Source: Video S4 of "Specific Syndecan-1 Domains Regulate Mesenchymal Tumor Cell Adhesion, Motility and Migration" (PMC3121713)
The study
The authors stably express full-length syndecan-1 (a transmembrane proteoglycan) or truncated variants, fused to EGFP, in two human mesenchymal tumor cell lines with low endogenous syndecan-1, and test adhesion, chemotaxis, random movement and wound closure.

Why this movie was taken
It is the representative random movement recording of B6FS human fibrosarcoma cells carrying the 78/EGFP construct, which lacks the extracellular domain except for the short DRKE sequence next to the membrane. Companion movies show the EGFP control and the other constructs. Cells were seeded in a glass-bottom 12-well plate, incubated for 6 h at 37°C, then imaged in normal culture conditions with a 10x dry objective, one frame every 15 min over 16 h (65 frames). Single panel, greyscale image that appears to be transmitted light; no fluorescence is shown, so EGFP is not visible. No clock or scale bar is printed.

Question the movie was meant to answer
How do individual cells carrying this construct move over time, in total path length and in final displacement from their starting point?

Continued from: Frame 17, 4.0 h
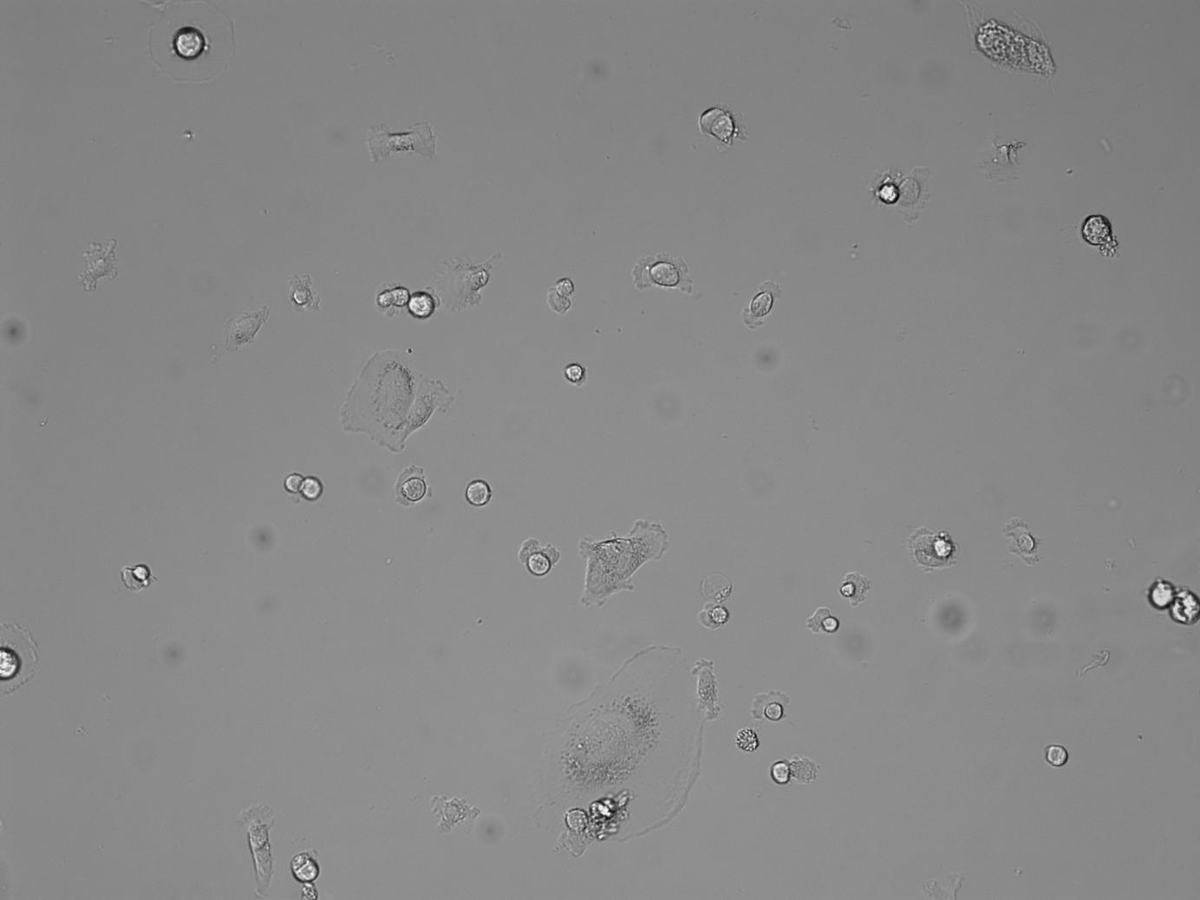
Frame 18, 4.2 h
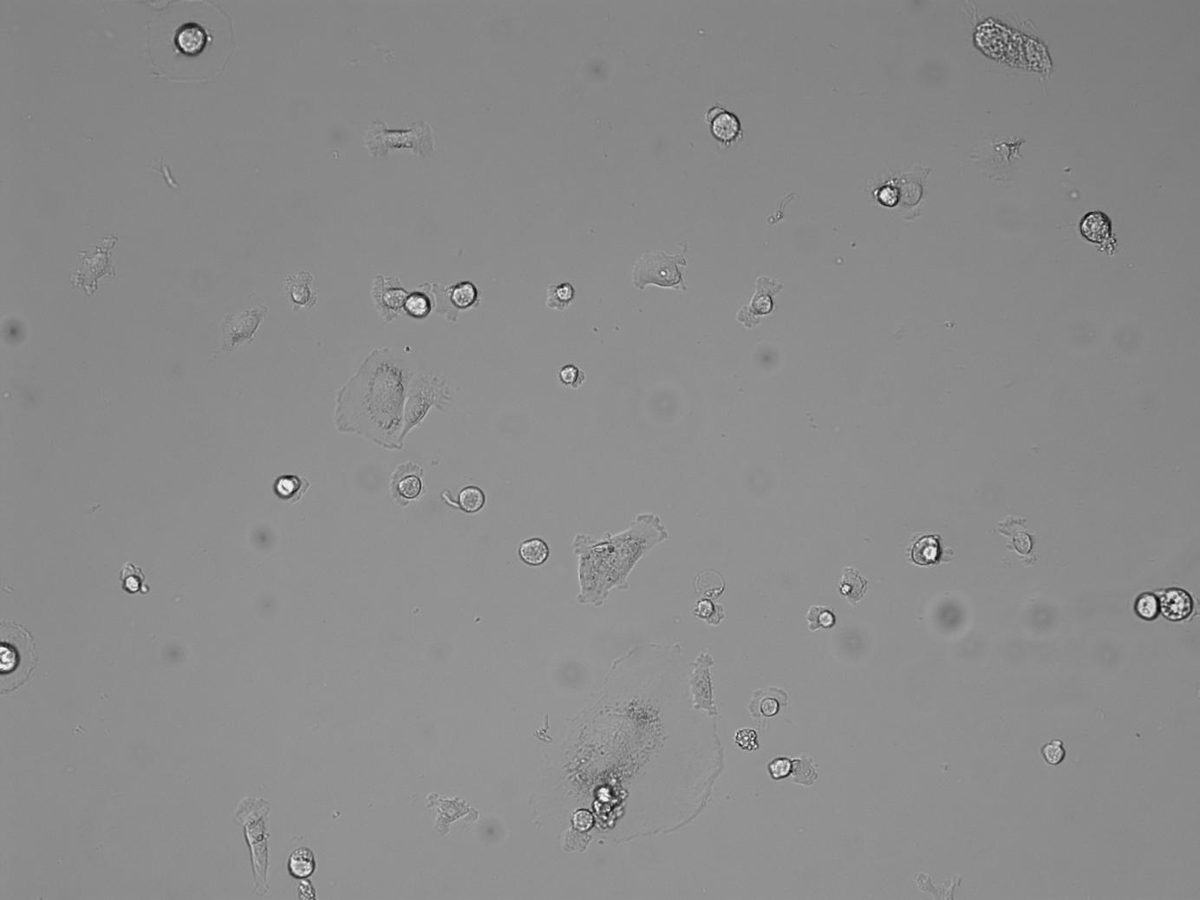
Cells are still switching between spread and rounded states faster than they travel. The fringed oval cell above centre flattened into a broad one-sided sheet with a thin tail at the opposite edge, a plausible front and rear, though the body has hardly moved. Meanwhile the tailed cell left of it pulled in to a fringed sphere while a rounded neighbour flattened. The ruffled cell beside the triangular one also became a smooth sphere, through adhesion loss or early mitotic rounding.

The giant cell advanced its right lamella again, now past the lower end of the spindle cell, while its granular centre moved only slightly. Actin protrusion is therefore leading body transport.

The proposed daughters now appear as one refractile body with a small ruffle. They probably overlap, but because they did not respread side by side, my division call was too firm. The blebbed sphere keeps its knobs and has not divided, slightly favouring death.

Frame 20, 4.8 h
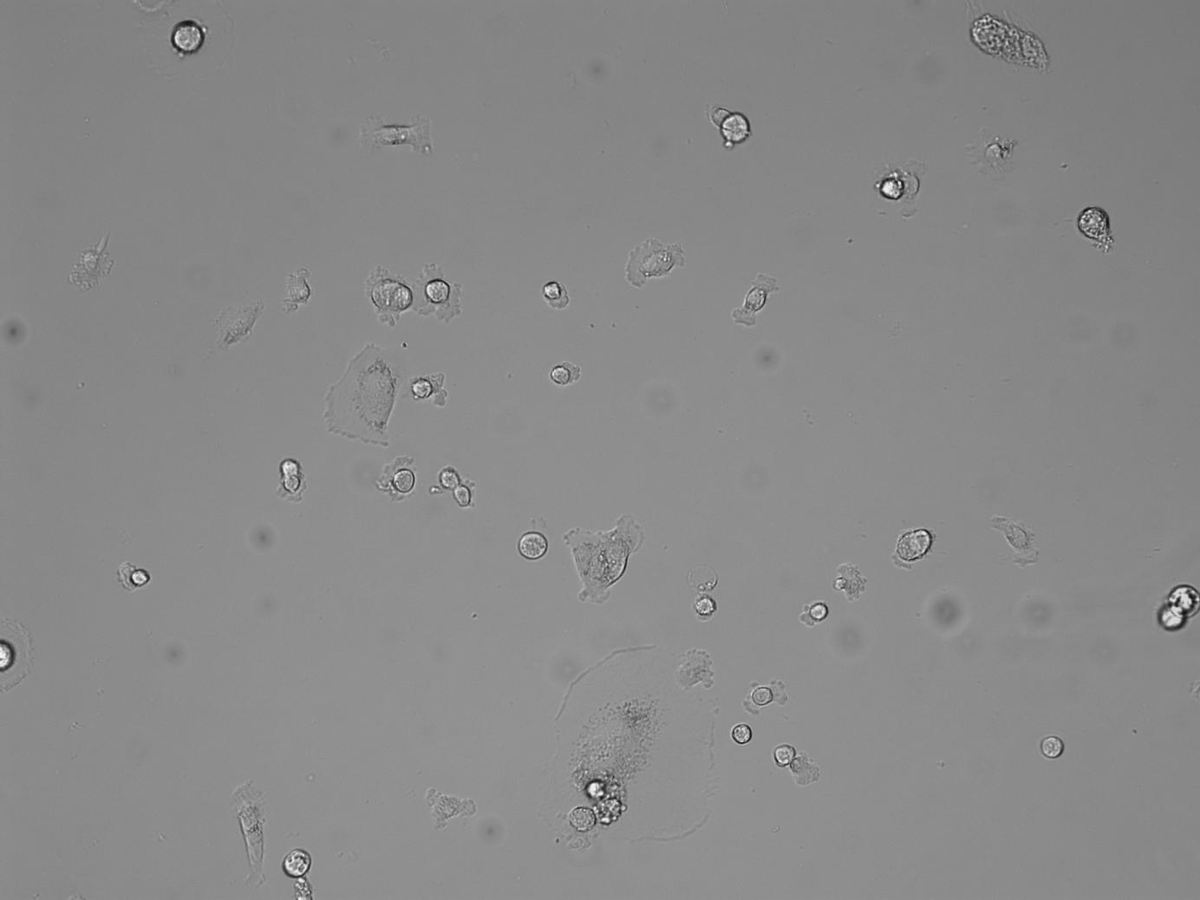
Two events consistent with division now stand out. The smooth sphere below and to the right of the mid-sized spread cell stays single at 4.5 h, then becomes two smaller, touching cells of similar size with fringes, as expected for cytokinesis followed by early respreading. The earlier proposed daughters separate into two bodies again at 4.5 h, so they had overlapped and my retreat from that division call was premature.

The neighbour of the mid-sized cell fans out on the far side while a thin tail stays anchored at the contact, then rounds up within 15 minutes, its adhesions probably yielding to contraction. The mid-sized cell keeps a smooth edge there and a lamella opposite, with only slight displacement.

Other polarity fades: the one-sided sheet above centre spreads around its body again, and the giant cell reopens a smooth margin on its upper left, so its travel did not persist. The spindle beside it shortened into a ruffled sheet, weakening contact guidance. The blebbed sphere is smooth again, which weakens my death reading.

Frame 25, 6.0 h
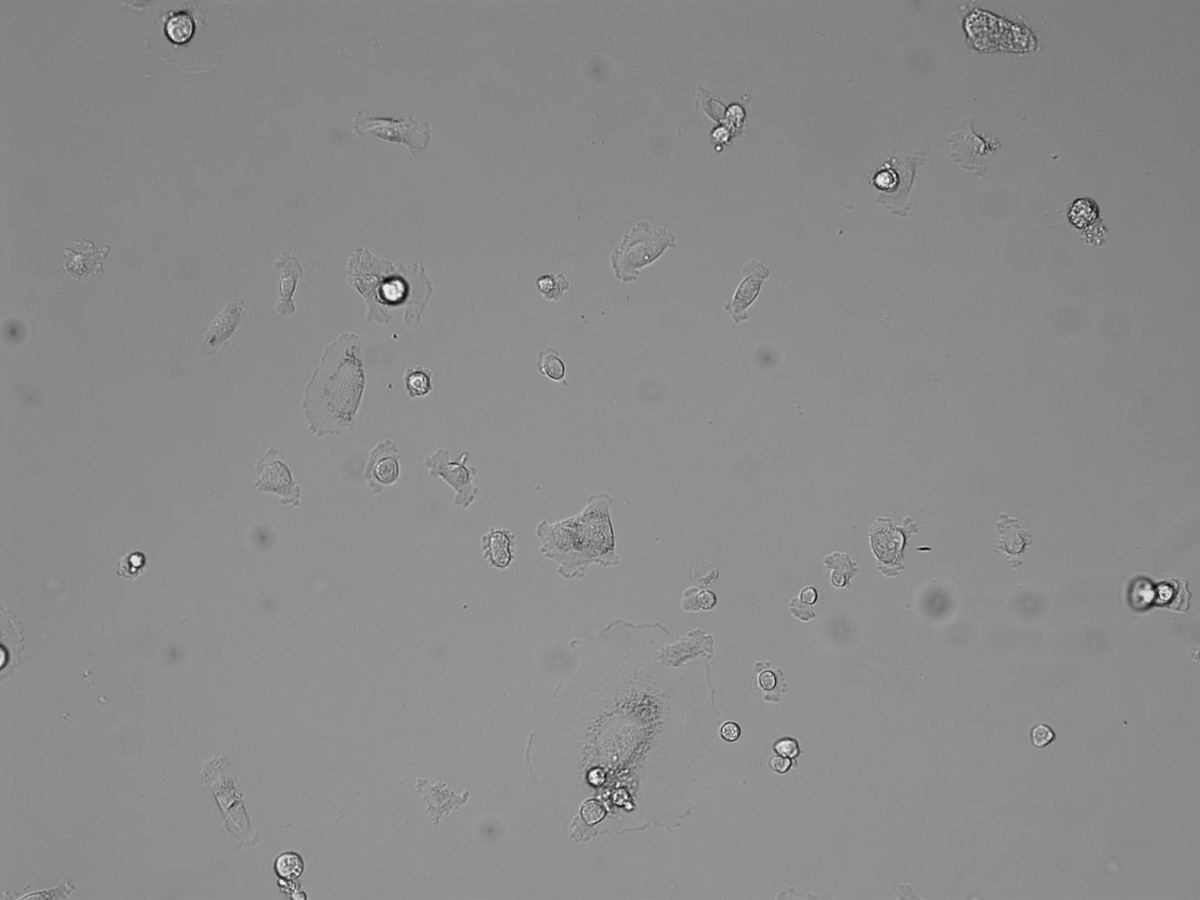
Division adds more cells here, while polarity still comes and goes. The sphere beside the angular cell above the giant cell splits into two short, end-to-end bodies at 5.0 h, then two small spheres at 5.2 h, as expected for cytokinesis. By 5.8 h only one fringed oval is visible, so the daughters overlap or the furrow regressed. The daughters below the mid-sized cell likewise now form one lobed sheet, leaving that division's outcome uncertain. The upper sphere becomes two at 5.2 h and stays so, making mitosis more likely there.

The small fringed cell right of the giant draws out into a teardrop at 5.2–5.5 h, then rounds again almost where it began: its front lasted too briefly to give displacement. The mid-sized cell becomes a smooth oval and shifts slightly beyond the field drift.

The giant cell pushes its upper and left margins outward around a nearly stationary centre. The former spindle re-elongates along that margin, partly reviving contact guidance.

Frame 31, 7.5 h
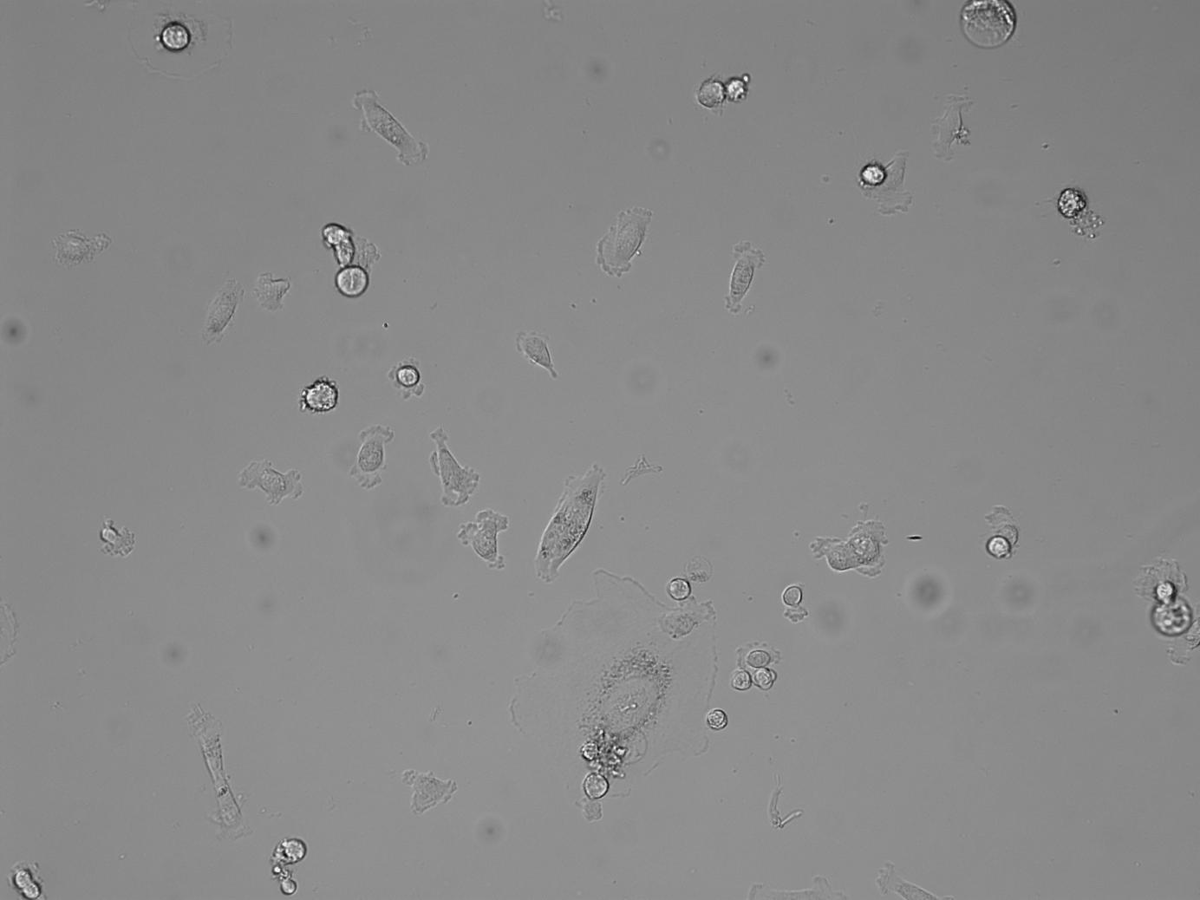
Several attached cells now lengthen and hold a single axis for longer than before, but they still gain little displacement. The angular cell above the giant cell draws its sides in by 6.5 h, becoming a spindle that keeps lengthening to 7.5 h. Actomyosin probably narrows it between adhesions at both ends, but with neither end releasing, its body barely travels beyond the field drift. Its fringed neighbour also gains broader lamellae, and the elongated cell in the upper left lengthens. The giant cell's nucleus creeps on, about one small-cell diameter in this stretch.

Other cells lose adhesion abruptly. The large cell at the upper right rounds by 6.2 h and stays an undivided sphere with its granules crowded to one side. The mid-sized cell remains a spread oval through 7.2 h, then becomes a knobbly sphere by 7.5 h; mitotic rounding or death is possible.

Right of the giant cell, the round pair reaches the fringed cell by 7.0 h. Higher up, a small fringed cell touches a larger oval one at 7.2 h, and by 7.5 h they share one outline, so one has probably slid over the other. Farther right, a lone round cell vanishes as one appears beside the ruffled cell at 6.8 h; its shift, without a lamella, suggests passive drift.

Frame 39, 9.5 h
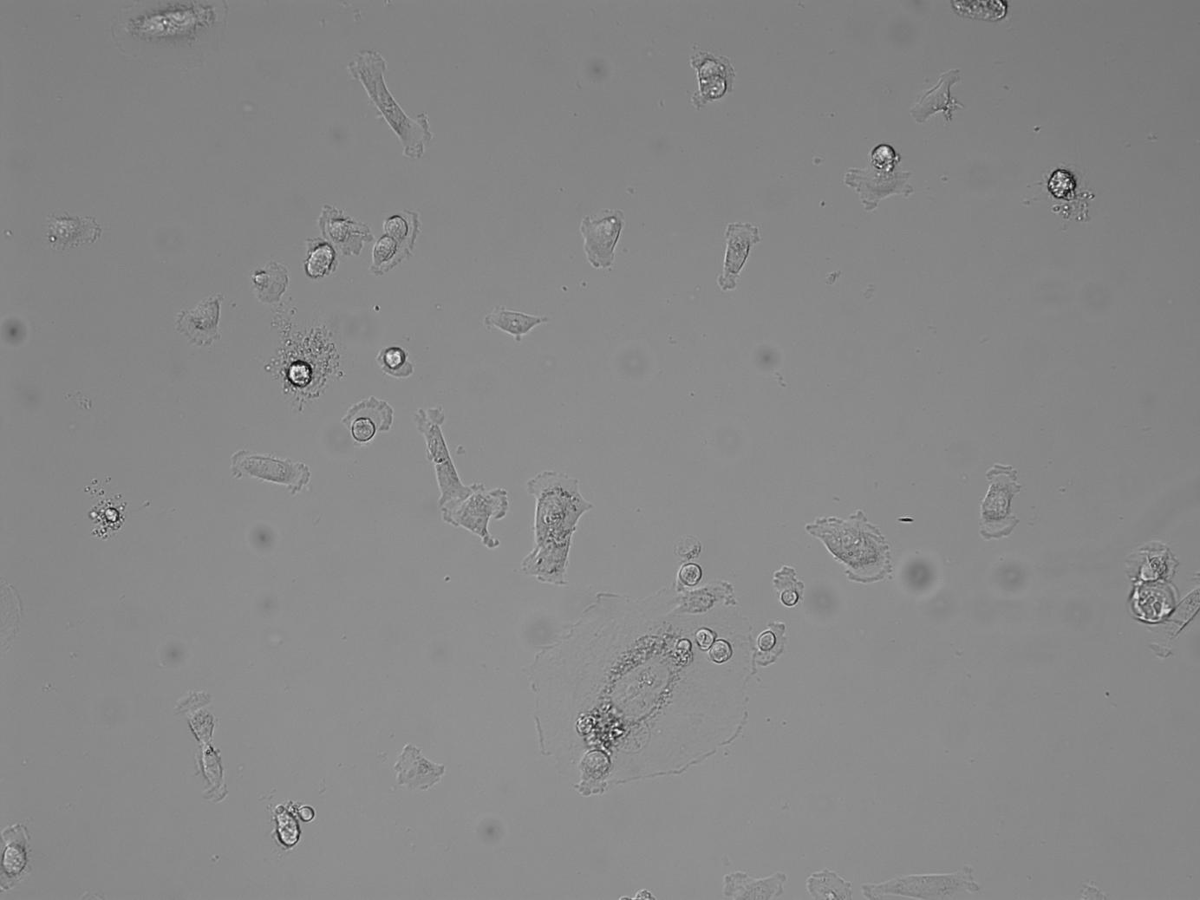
Cell death and renewed spreading now account for most of the change, with little net displacement. The knobbly sphere left open at 7.5 h most likely died: by 8.2 h it is a shrunken, dense body in a halo of fine fragments, undivided through 9.5 h, as in apoptotic blebbing. The small cell at far left rounds up and fragments similarly. In the right-edge clump, one rounded cell swells into a large pale sphere by 8.8 h. Tracks of the two fragmented cells should end here.

The large sphere in the upper-left cluster shows a midline band at 7.5 h, probably a metaphase plate. Where it lay there are two spheres at 7.8 h, as expected for division, and the cluster's cells have flattened by 9.5 h. Near the right edge, a rounded cell respreads by 9.2 h.

The spindle above the giant cell loses its single axis, widening into a broad sheet nearly in place. The giant extends its lower-right lamella while its left margin withdraws, and its nucleus moves about another small-cell diameter in that direction. Small round cells now sit nearer its granular centre, partly because the nucleus approached them and partly because they moved inward over the lamella, by retrograde flow or drift.

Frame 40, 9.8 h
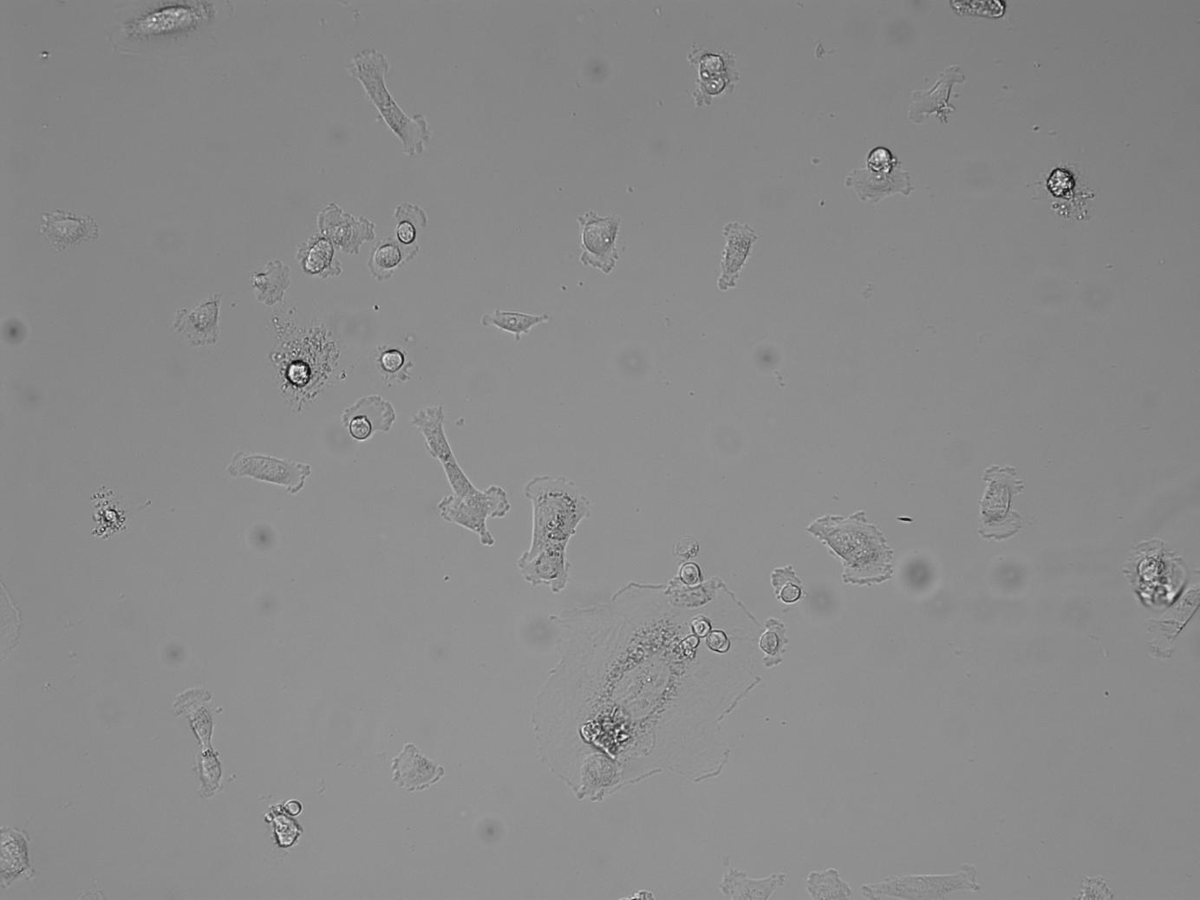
The giant cell is remodelling its edge sector by sector, while its granular centre stays almost still. The lower-right margin was one smooth line and is now broken into segments, with one stretch pushed outward beside a notch that has drawn in. The upper edge beside the small cells has advanced and looks taut, whereas the upper-left corner has pulled back. Local actin protrusion and contraction probably compete around the rim, so no sector dominates long enough to carry the body.

The round cell at its lower end has flattened, showing firmer adhesion. The two spheres near its centre shifted slightly upward rather than farther inward, which weakens my retrograde-flow suggestion.

The broad cell just above the giant now has a waist and a lamella at each end, with a rounded body in the lower lobe; it may be two overlapping cells. In the upper-left cluster, two touching cells have rounded and parted slightly. Elsewhere, most attached cells renew their ruffles with little displacement.

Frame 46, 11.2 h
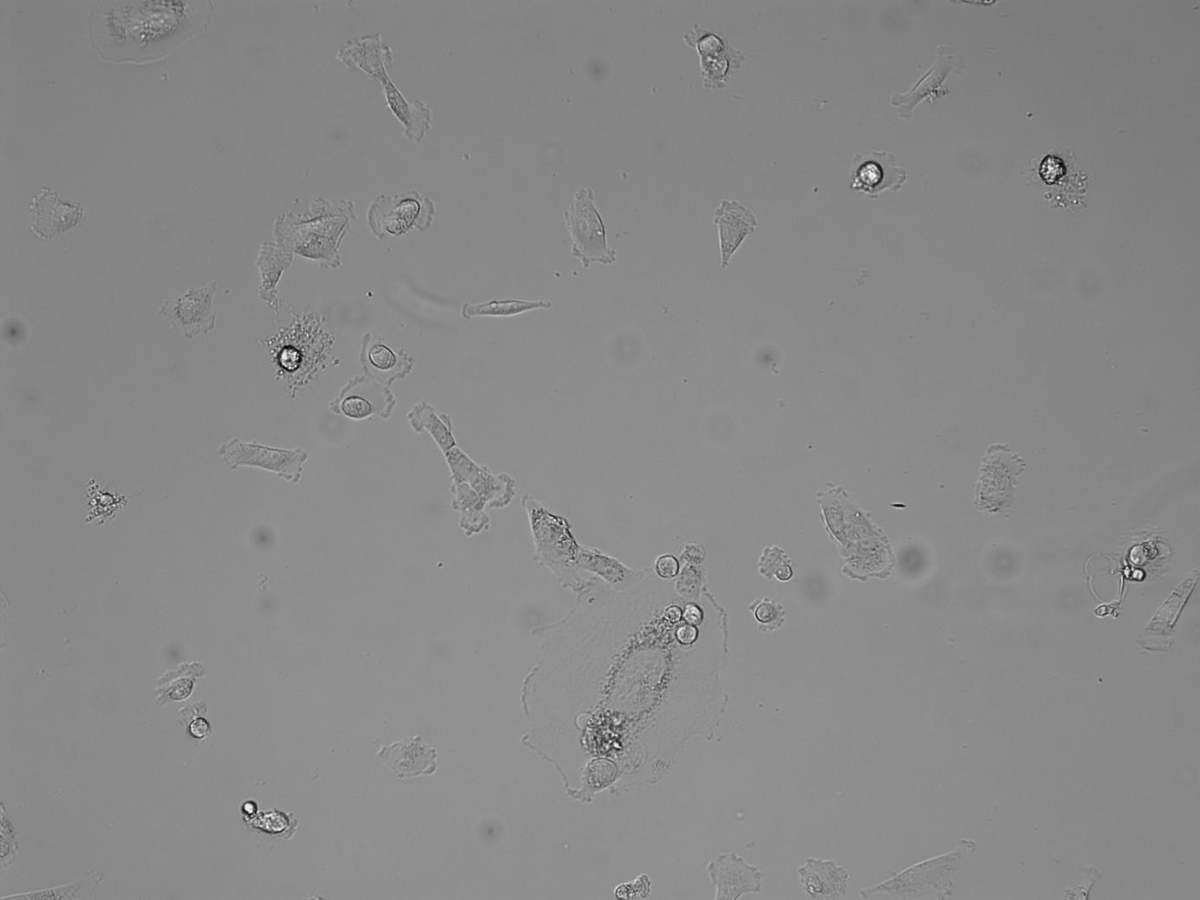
Cells that looked single are now resolving into separate neighbours. The waisted cell above the giant was indeed two: from 10.5 h a smooth body emerges from its lower lobe, and by 11.2 h it lies end to end with the granular partner, against the giant cell. Outward protrusion probably pulled the pair into line. The forked cell to its left also shows two bodies at 10.5 h, then closes up again, so it too is probably a pair. At lower left, a joined pair separates into two rounded cells by 11.0 h.

The giant cell draws in its right and lower-right margins around a stationary centre, so contraction now outweighs protrusion there.

Small cells in the upper-left cluster respread, but one pair now overlaps, making individual tracks ambiguous. The wedge-shaped cell above centre right holds a broad front and tapered rear, advancing slightly beyond field drift. At the right edge, the loose clump develops large, thin-walled blisters, probably dying as membrane detaches from cortex.

